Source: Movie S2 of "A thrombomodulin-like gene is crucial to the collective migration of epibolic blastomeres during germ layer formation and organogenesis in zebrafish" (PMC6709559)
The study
Thrombomodulin (TM) is a membrane protein known in mammals for its anticoagulant activity. The authors lower the level of a zebrafish TM-like protein, TM-b, by injecting a morpholino into 1- to 2-cell embryos, and examine development and circulation.

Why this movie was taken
It is the TM-b morphant recording in the blood-flow test; a separate movie shows a wild-type larva. A 3-day-old larva is mounted in methylcellulose and filmed from the side, trunk area, anterior to the right, in transmitted light under a stereomicroscope. There is one panel and no fluorescent marker. The red box marks a single red blood cell inside the caudal vein, followed from frame to frame to measure distance and velocity. Recording was at 60 frames per second and the paper's analysis used stills within 0.167 s; that the 10 frames here are those stills is likely but not stated. No clock or scale bar is visible.

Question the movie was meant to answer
How do red blood cells travel in the caudal vein of a larva with TM-b knocked down, and how far does the boxed cell move?

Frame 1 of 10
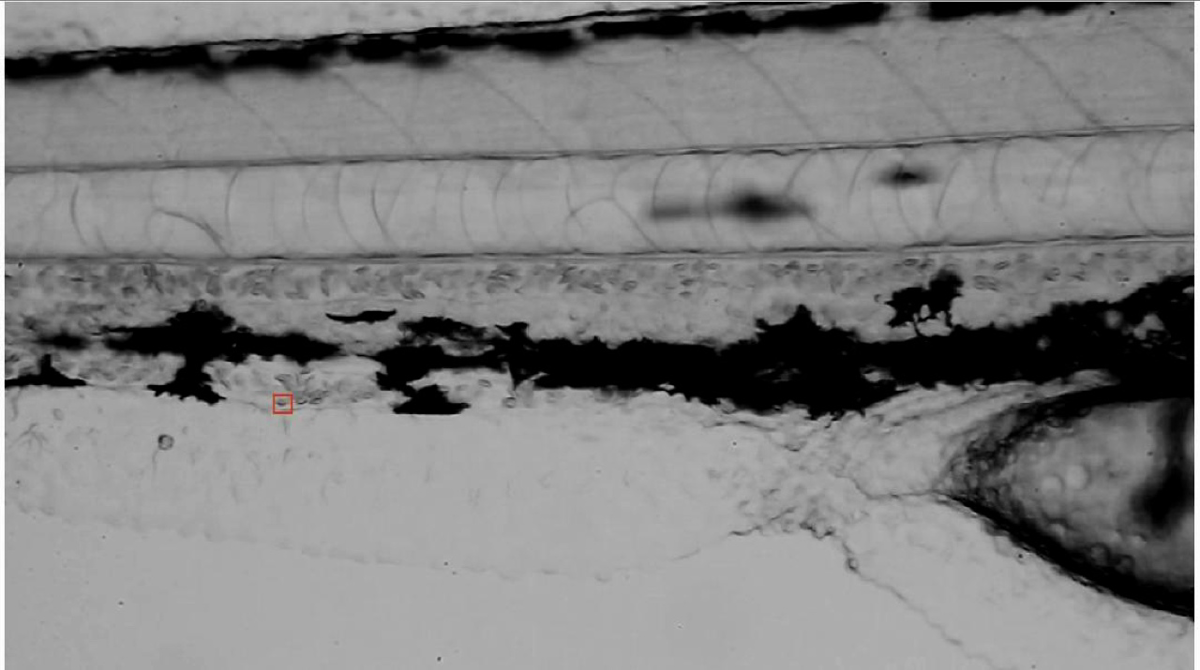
Blood in this larval tail runs in a loop: the heart drives red cells backward through the dorsal aorta, just under the notochord, and the caudal vein below returns them toward the head, to the right. The vacuolated notochord cells and the muscle segments above them look orderly, and the tapered yolk extension with the vent region lies anteriorly.

In mammals, endothelial thrombomodulin binds thrombin and redirects it to activate protein C, which restrains clotting. Whether TM-b acts this way in fish is part of the wider question. Its loss could alter flow through clotting, vessel formation or weaker heart output, and tracking a red cell measures the resulting flow without separating these causes.

At the start, both vessels have open lumens containing blood. Red cells crowd the aorta, while in the vein small oval cells, hemoglobin-bearing and probably nucleated as in other fish, show between the melanophores. The boxed cell lies at the vein's ventral edge, where drag from the wall normally makes flow slower than at the center. No obvious clot fills the visible stretches, although pigment hides much of the vein. A single still cannot show whether these cells are moving, so this position is only the reference point for measuring travel.

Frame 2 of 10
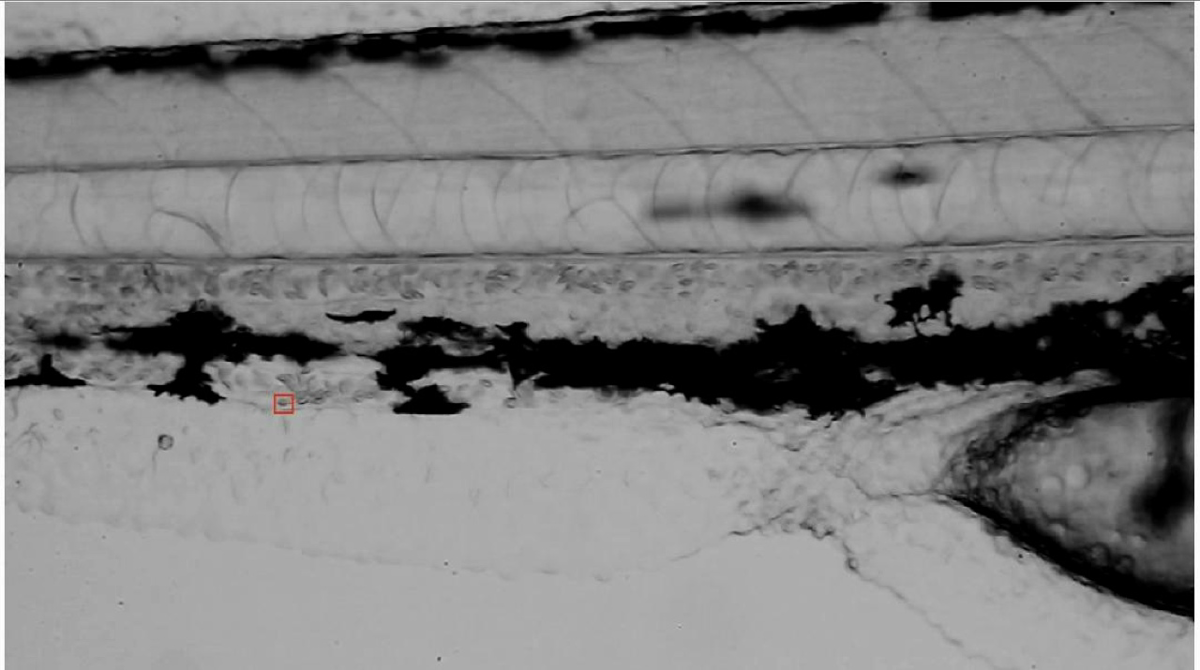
Blood is moving slowly in both limbs of the loop. The boxed red cell and its neighbours along the ventral wall of the caudal vein gain only about a tenth of a cell length headward, and venous cells farther from the wall gain up to about a fifth. The shift is small, but it is shared by the group and the pigment cells stay put, so slow plasma is carrying them.

Aortic red cells keep their pattern and slide tailward together, by roughly a sixth of a cell length along most of the visible vessel. The opposite directions in the two vessels show real circulation and not a shift of the larva. Such slow movement in both limbs fits low driving pressure, either from weak heart output or a lull between beats, though resistance elsewhere in the circuit could do the same.

If these are consecutive 60-per-second stills, only about 17 ms has passed, and all ten would cover less than half of a typical heartbeat at this age. One step therefore cannot tell sluggish flow from a brief lull, and it does not show clotting.

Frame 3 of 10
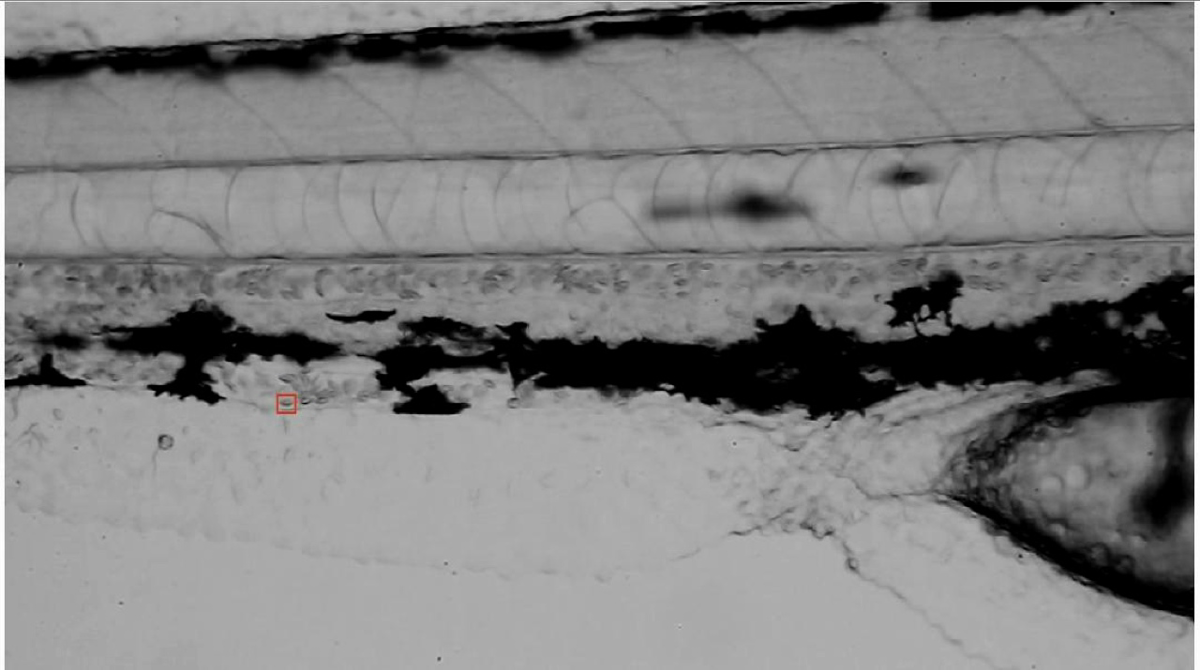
The boxed red cell moves headward along the ventral wall of the caudal vein, so it is carried by flow rather than held fast. It gains a little over a quarter of its own length, while the pigment cells and notochord cell borders stay put, so the larva itself has not shifted. Nearby cells along the same wall keep much the same spacing and move forward with it, which fits slow plasma moving them together.

In the aorta, the red cells shift tailward as a recognizable pattern by about a third of a cell length along most of the visible vessel. The loop therefore remains open and is weakly driven. Movement in both vessels is about twice that of the previous step. A heartbeat could do this, but a pulse would normally be strongest in the artery and damped in the vein, whereas here both rise by a similar factor together. The wild-type recording shows a similar jump at the same step, so these two stills are more probably farther apart in time.

The movement argues against complete blockage of this venous stretch, but not against partial obstruction elsewhere. Low heart output, a lull between beats and wall drag on the boxed cell all remain possible, and no clot is visible.

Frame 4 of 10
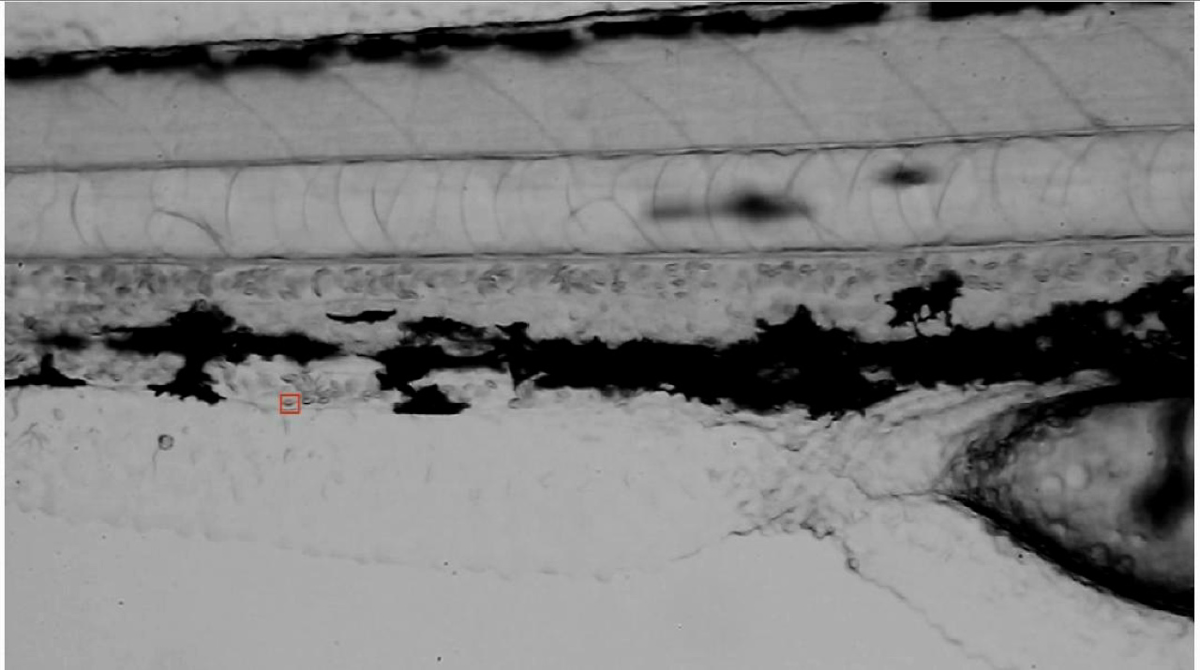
The boxed red cell keeps creeping headward along the ventral wall, gaining roughly a fifth to a quarter of its length. The venous cells just ahead gain about a sixth and keep their grouping, while the notochord borders and melanophores stay fixed, so slow plasma is probably carrying the group along. Successive gains in one direction make real transport more convincing than measurement jitter, and they weaken the idea that this cell is adhering to the endothelium.

In the aorta, the red cells slide tailward as a group by about a sixth of a cell length, roughly half the previous step, and most of the venous group also advances less than before. Both limbs fall back together, which fits a step covering less time better than a pulse dying away. Neither vessel shows the surge expected from a strong arterial pulse. That still fits weak cardiac output, raised resistance elsewhere or the slow part of a beat, and so short a sample cannot separate them. No clot appears in the visible lumen.

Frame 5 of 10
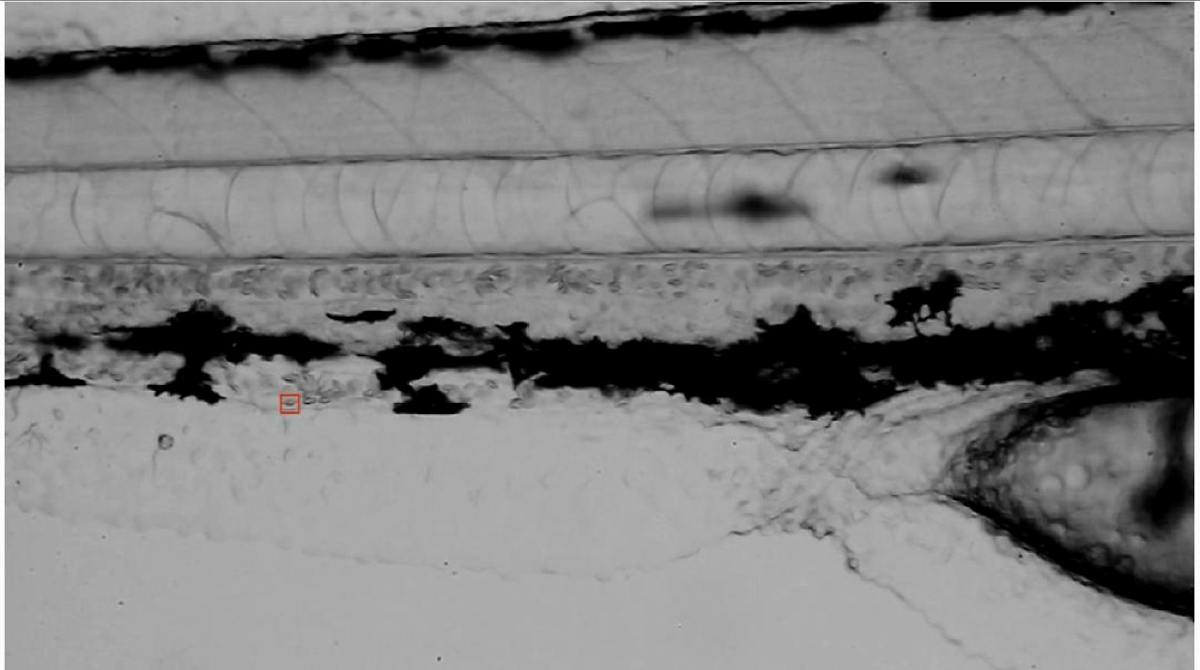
Both limbs keep moving slowly, in opposite directions. In the caudal vein, the boxed red cell gains only about a tenth of its length or less, but the two cells ahead of it along the ventral wall advance by about that much or slightly more, and cells farther from the wall by about a fifth. The group has therefore not paused; the boxed cell's smaller reading lies near measurement error, or reflects its place close to the wall.

In the dorsal aorta, the same clusters and curved cells can be followed and slide tailward by about a fifth of a cell length, similar along most of the visible vessel and only marginally more than in the last step. The cells hold their arrangement, so this is steady transport of a slowly moving column rather than the arrival of a fresh heartbeat.

The aorta is still perfused and the vein still drains, both at low speed. Weak output, resistance somewhere in the circuit, a lull between beats and wall drag on the boxed cell all remain possible, and no clot is visible.

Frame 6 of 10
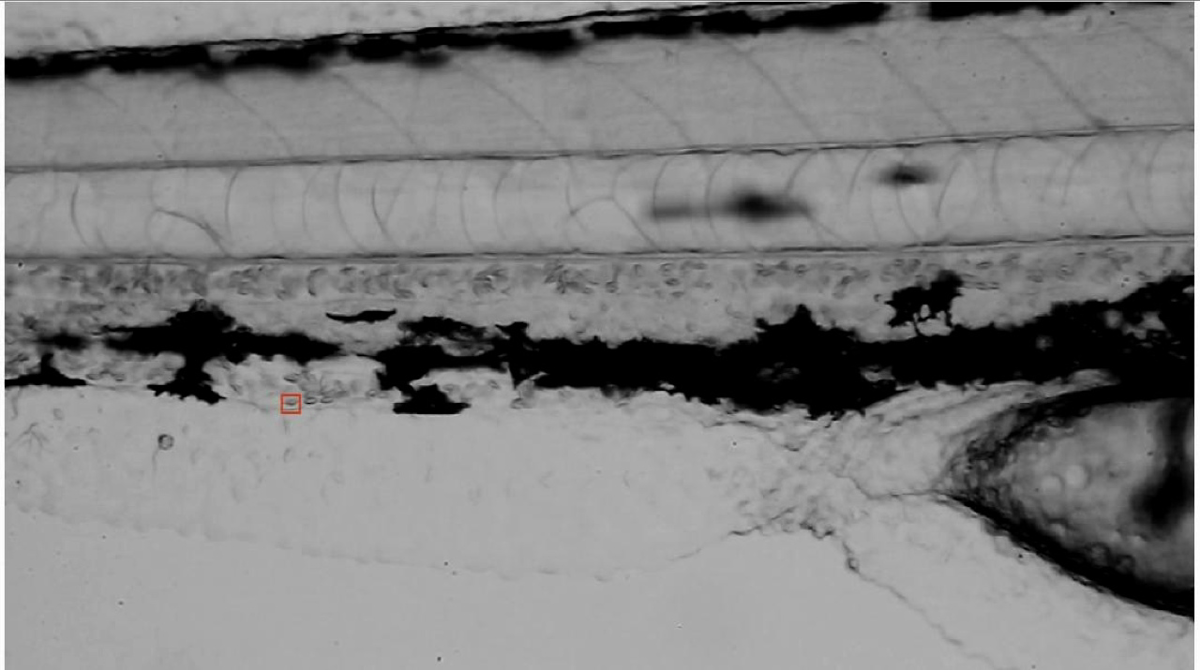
Flow continues at the same low speed in both vessels. In the caudal vein, the boxed red cell gains roughly a tenth to a sixth of its length headward. Its two neighbours ahead along the ventral wall advance by a similar or slightly larger amount and nearly keep their spacing, and cells farther from the wall move more, so the group is still behaving as cells in slow plasma rather than as one cell stuck to endothelium.

In the aorta, the curved cells and clusters are easily matched and have slid tailward by about a fifth of a cell length, much the same as in the last step. No surge builds in the aorta or arrives in the vein.

Such slow but uninterrupted motion in both limbs suggests low driving pressure, from poor cardiac output or the slow part of a beat, though resistance elsewhere in the circuit could also slow both. No clot is visible, and this brief sample cannot tie the slowness to coagulation.

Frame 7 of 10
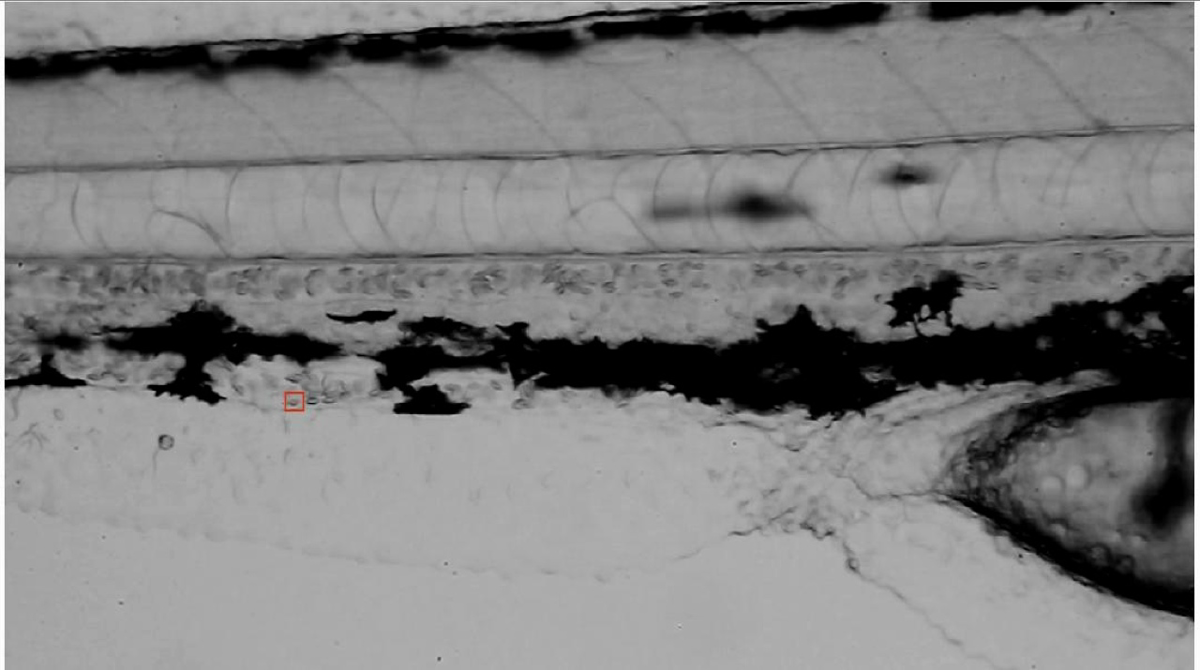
The boxed red cell continues headward, gaining up to about a fifth of its length. The two cells just ahead advance by nearly the same amount and keep their distance from it, so slow plasma is still carrying the group. The cell stays at the same small distance from the ventral wall. It travels along the endothelium without being held by it and without drifting toward the faster central stream.

Aortic red cells remain easy to match and slide tailward by about a sixth of a cell length, above the yolk extension as elsewhere, slightly less than in the last step. With no arterial surge visible and the vein moving much as before, nothing here marks a heartbeat; the small differences between steps are close to measurement error. Low cardiac output, a lull between beats and resistance elsewhere all remain possible. The visible venous stretch is still open to flow, and no clot appears.

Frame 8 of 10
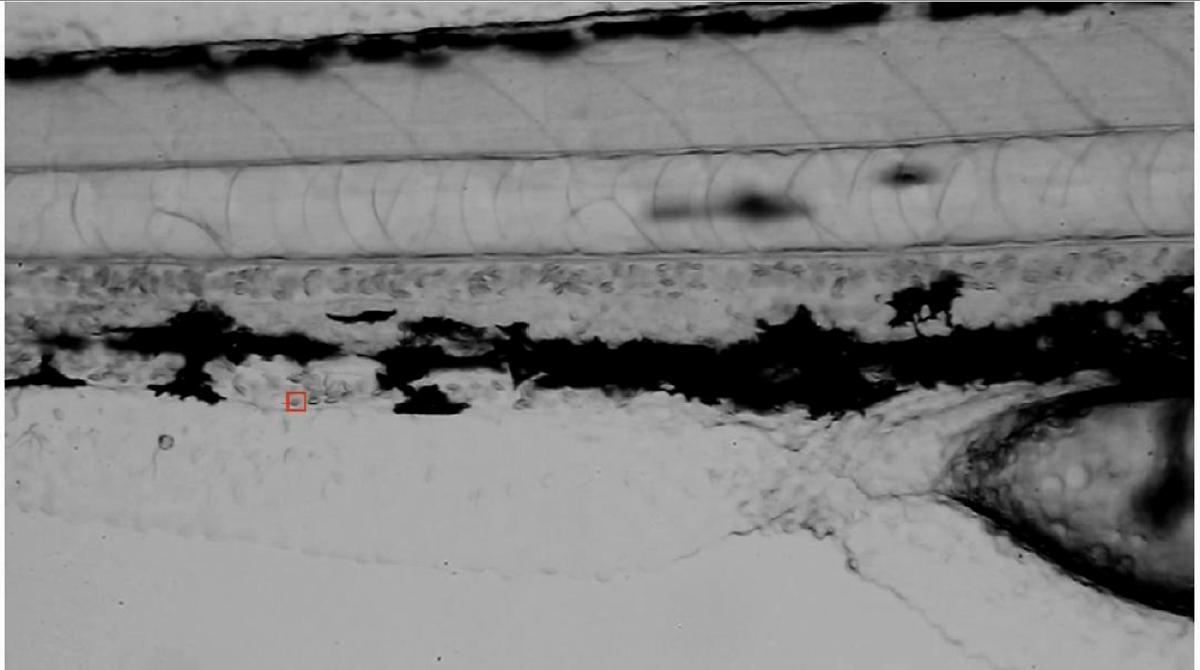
The boxed red cell still creeps headward in the caudal vein, gaining about a fifth of its length. The two cells ahead along the ventral wall edge forward by a similar or slightly smaller amount, while notochord borders and pigment stay fixed, so slow plasma is probably still carrying the group. The boxed cell keeps its distance from the wall, where drag normally makes flow slower than at the center. The shared movement is the best evidence that it is not adhering to endothelium.

Aortic cells keep almost the same pattern and slide tailward by about a sixth of a cell length, with no surge. Adding the small steps so far, the boxed cell has advanced a little over one cell length. If these are the 60-per-second stills, that covers roughly 0.12 to 0.13 s, less than a typical heartbeat at this age, so weak output, added resistance and a lull between beats remain unseparated. No clot is visible.

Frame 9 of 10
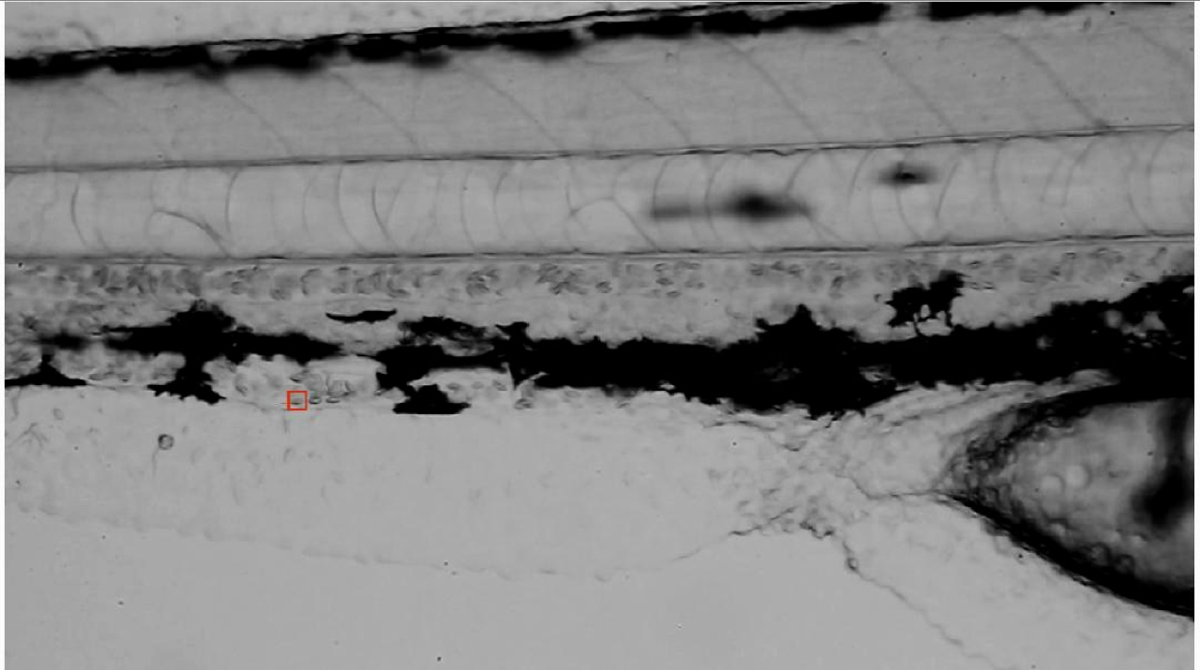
Slow flow continues in both limbs. The boxed red cell itself gains at most a small fraction of its length headward, no more than measurement error, but the cells ahead of it along the ventral wall of the caudal vein advance by about a tenth to a sixth of a length, and those farther from the wall by about a fifth. The vein has therefore not stopped. The second cell ahead has by now drawn away from the boxed cell by about a quarter of a cell length since the start, which fits stronger wall drag on the boxed cell.

In the aorta, the small clusters remain individually recognizable and slide tailward by about a sixth of a cell length, the same as in the last step. The arterial side keeps a weak, steady push, without a surge that could speed the venous return.

Apart from one larger step near the start, which both vessels shared, movement has been nearly even and no clear fading of driving pressure is seen. The boxed cell's total travel is a little over one cell length. Weak cardiac output, raised resistance and a lull between beats still cannot be separated, and no clot is visible.

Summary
The heart drives red cells tailward in the dorsal aorta, and the caudal vein returns them headward. Both limbs held moving cells in open visible lumens throughout. From frames 1 to 9 the boxed cell crept headward near the vein's ventral wall, while notochord borders and pigment stayed fixed. Frame 10 repeats frame 9 and adds no time. Aortic cells can be matched from still to still and slid tailward together by about one and a half cell lengths in all.

Movement was nearly even in both vessels, except between frames 2 and 3, when both about doubled at once. The wild-type recording shows a similar jump at the same step, so a skipped frame is more likely than a heartbeat. No arterial surge appeared. Slow transport in both limbs without visible blockage fits weak cardiac output, raised resistance in the circuit or a lull between beats, with wall drag on the boxed cell. In mammals thrombomodulin restrains clotting, but nothing here links the slowness to coagulation.

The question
Partly answered. Red cells in this morphant's caudal vein travel slowly headward. The boxed cell moves about 1.2 to 1.3 cell lengths. If a red cell is about 10 µm long (PMC10721208) and the stills span 0.13 to 0.15 s, that is roughly 12 µm, or near 0.1 mm/s, an estimate because there is no scale bar or clock. In the wild-type movie, at about the same magnification, the boxed venous cell covers about nine times that distance over the same number of steps. That cell rides farther from the wall, but even the morphant's fastest tracked venous cells cover only about two cell lengths, roughly a sixth of the wild-type distance. One larva of each kind, followed for less than a typical heartbeat (about 0.37 s at 162 beats per minute in 2-day wild-type embryos, PMC10721208), cannot show that TM-b loss causes the slowness.

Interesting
1. Venous cells dorsal and ahead of the boxed one advance up to about half as far again as it does. The boxed cell therefore underestimates the faster flow in this vein, probably because of wall drag. Moderate to high confidence for the difference, moderate for the cause. Test: image labelled red cells (gata1 reporter) at high speed and map velocity across the vein over several beats.

2. The aorta is slow too, near 0.1 mm/s, whereas peak aortic speed near 2.5 mm/s was measured in an untreated 2-day embryo (PMC1955438). The whole loop is slow in this sample, not the vein alone. Weak ejection, downstream resistance or the slow part of a beat could explain it. Slow aorta: high confidence; cause: low. Test: film heart and aorta together over several beats, measuring stroke volume, rate and cell density in control and rescued morphants.

3. Notochord and muscle segments look orderly, and no obvious pool of red cells lies outside the vessels. Slow flow therefore need not reflect gross trunk malformation or bleeding here. Moderate confidence, as pigment hides much of the vein. Test: use unpigmented larvae with endothelial, thrombocyte and fibrin(ogen) reporters, plus a TM-b mutant.

